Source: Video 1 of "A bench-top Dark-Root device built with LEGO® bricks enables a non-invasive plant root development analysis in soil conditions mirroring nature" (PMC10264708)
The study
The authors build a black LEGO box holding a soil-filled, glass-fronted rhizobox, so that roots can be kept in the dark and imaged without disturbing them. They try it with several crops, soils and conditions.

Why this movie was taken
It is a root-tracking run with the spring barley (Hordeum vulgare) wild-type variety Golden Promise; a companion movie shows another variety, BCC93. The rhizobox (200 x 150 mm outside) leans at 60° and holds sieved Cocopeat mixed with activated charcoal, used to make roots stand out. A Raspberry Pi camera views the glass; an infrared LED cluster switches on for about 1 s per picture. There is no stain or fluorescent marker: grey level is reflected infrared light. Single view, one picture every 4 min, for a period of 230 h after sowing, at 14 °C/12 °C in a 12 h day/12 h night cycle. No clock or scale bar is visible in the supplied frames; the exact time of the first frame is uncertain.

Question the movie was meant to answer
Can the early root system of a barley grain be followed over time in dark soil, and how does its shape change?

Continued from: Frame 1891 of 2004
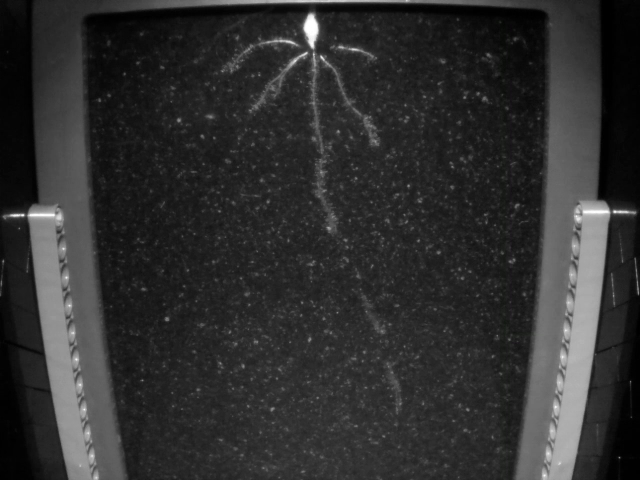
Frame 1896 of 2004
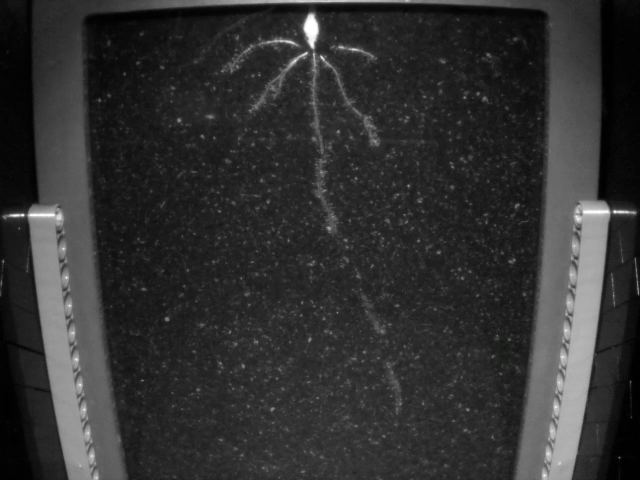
The root system shows no resolvable growth or bending over these 20 minutes. The primary root's lowest exposed segment ends at the same faint point, and the arched root, the opposite late seminal root and the flanking pair keep their lengths and courses. This adds little to the preceding 11 h and cannot separate buried tips from slowed ones.

The sideways streak beside the steeper flanking root returns at full length, and the arc beyond the arched root sharpens with it, far too fast for cell expansion. This is the sixth onset in the run, each about 24 h after the last, so a daily light coming on is the likely cause. Each earlier spell lasted about 10 h, which does not match the stated 12 h day exactly, so it may be room or chamber light.

If the light does mark the warmer 14 °C phase, division and elongation could speed up slightly. Whether they do cannot be judged here: the tips are out of sight, and 20 minutes is too short. No lateral or shoot is clear.

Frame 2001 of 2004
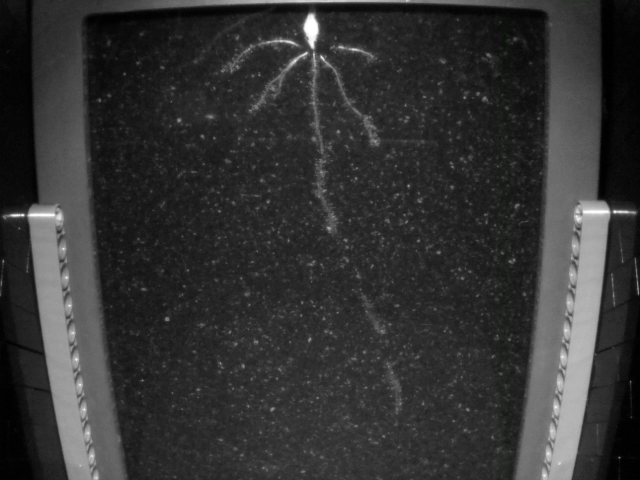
The root system ends the run with no resolvable extension or bending over these 7 h. The primary root's exposed part still ends at the same faint point, roughly ten grain lengths below the embryo. Its lowest segment brightens slightly in the first hours and then levels off, so root hair maturation there may be nearly complete, although the light that came on could contribute. The tip passed this point about 33 h ago. At its earlier pace it would by now be well below the imaged area, so the fixed end is compatible with continued growth out of sight, a buried tip or real slowing.

The sideways streak beside the steeper flanking root persists throughout, as in earlier daily light spells. Any gain in elongation that came with the lit phase is hidden, because no growing tip is exposed.

The opposite late root gains a little fuzz around its visible end, consistent with hairs on mature tissue, and the arched root and flanking pair keep their form. The visible system therefore remains a fan of seminal roots around a deep primary, with no clear lateral. A shoot could lie outside this view.

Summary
A barley embryo uses grain reserves to build seminal roots. Tip division and expansion behind the tip lengthen them, gravity steers new growth, and maturing epidermis adds root hairs. Times here count from the first frame, because 2004 pictures cover only about 134 h of the stated 230 h after sowing. The primary root emerged at about 5 h, and two flanking seminal roots at about 13 and 15.5 h (frames 146, 266). All three sped up together, by roughly half, around 32 to 35 h. A probable fourth seminal root grew out along the oblique flanking root and parted from it near 38 h. A late, arched root appeared near 41 h (726), and its probable counterpart opposite near 81 h (1341). Both started shallow and bent downward only in their newest parts. The primary was deflected from vertical, was hidden at about 60 to 73 h and 83 to 88 h, and each time resurfaced about where its earlier pace predicts. Its tip was last seen at about 100 h, roughly ten grain lengths below the embryo. Tissue the tip had passed dimmed, then became bright and fuzzy some 13 to 16 h after passage, consistent with root hairs. The segment that filled in afterward (1691) was such maturation, not new extension. Reserve use, auxin and cell division were not visible.

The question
This movie answers it partly. An early barley root system can be followed in dark substrate: frames 1, 146, 266 and 476 show a closed grain becoming three diverging roots, and frames 726, 996 and 1341 show later additions. Its shape changes from a single vertical axis to a fan of probably six seminal roots around a deep primary, without clear laterals (1691, 2001); a spring barley panel averaged 4.2 to 8 per genotype (PMC6454135). Root hair zones are probably visible too. Growth rates become unreliable once tips leave the glass, from about 48 h for the oblique flanking root and 54 h for the steeper one. The primary's continuity is inferred, but supported by position and pace. After 100 h no tip is exposed. A primary growing at its earlier pace would have left the imaged area by about 117 h, so the final stillness does not show arrest.

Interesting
1. Late seminal roots emerge shallow on opposite sides, the second about 39 h after the first, and then bend down. Emergence order could set rooting angle, giving staggered soil exploration. The pattern is moderately certain, its generality unknown. Test by measuring emergence times and angles in many grains, including gravitropism mutants, with three-dimensional imaging.

2. Fuzz is denser along the primary's middle and the steeper flanking root's end than on their upper parts (996, 1691, 2001). Local moisture, air gaps or root slowing could promote hairs. Confidence is low to moderate, since particles or glass contact could mimic this. Test with higher magnification, controlled moisture and a hairless mutant.

3. The primary apparently gained about five grain lengths between 60 and 100 h, while both flanking roots gained almost no visible length. Resources could favour the deepest root, but flanking tips may be buried. Confidence is low. Test by X-ray or MRI tracking, final excavation, and labelled-sugar allocation.

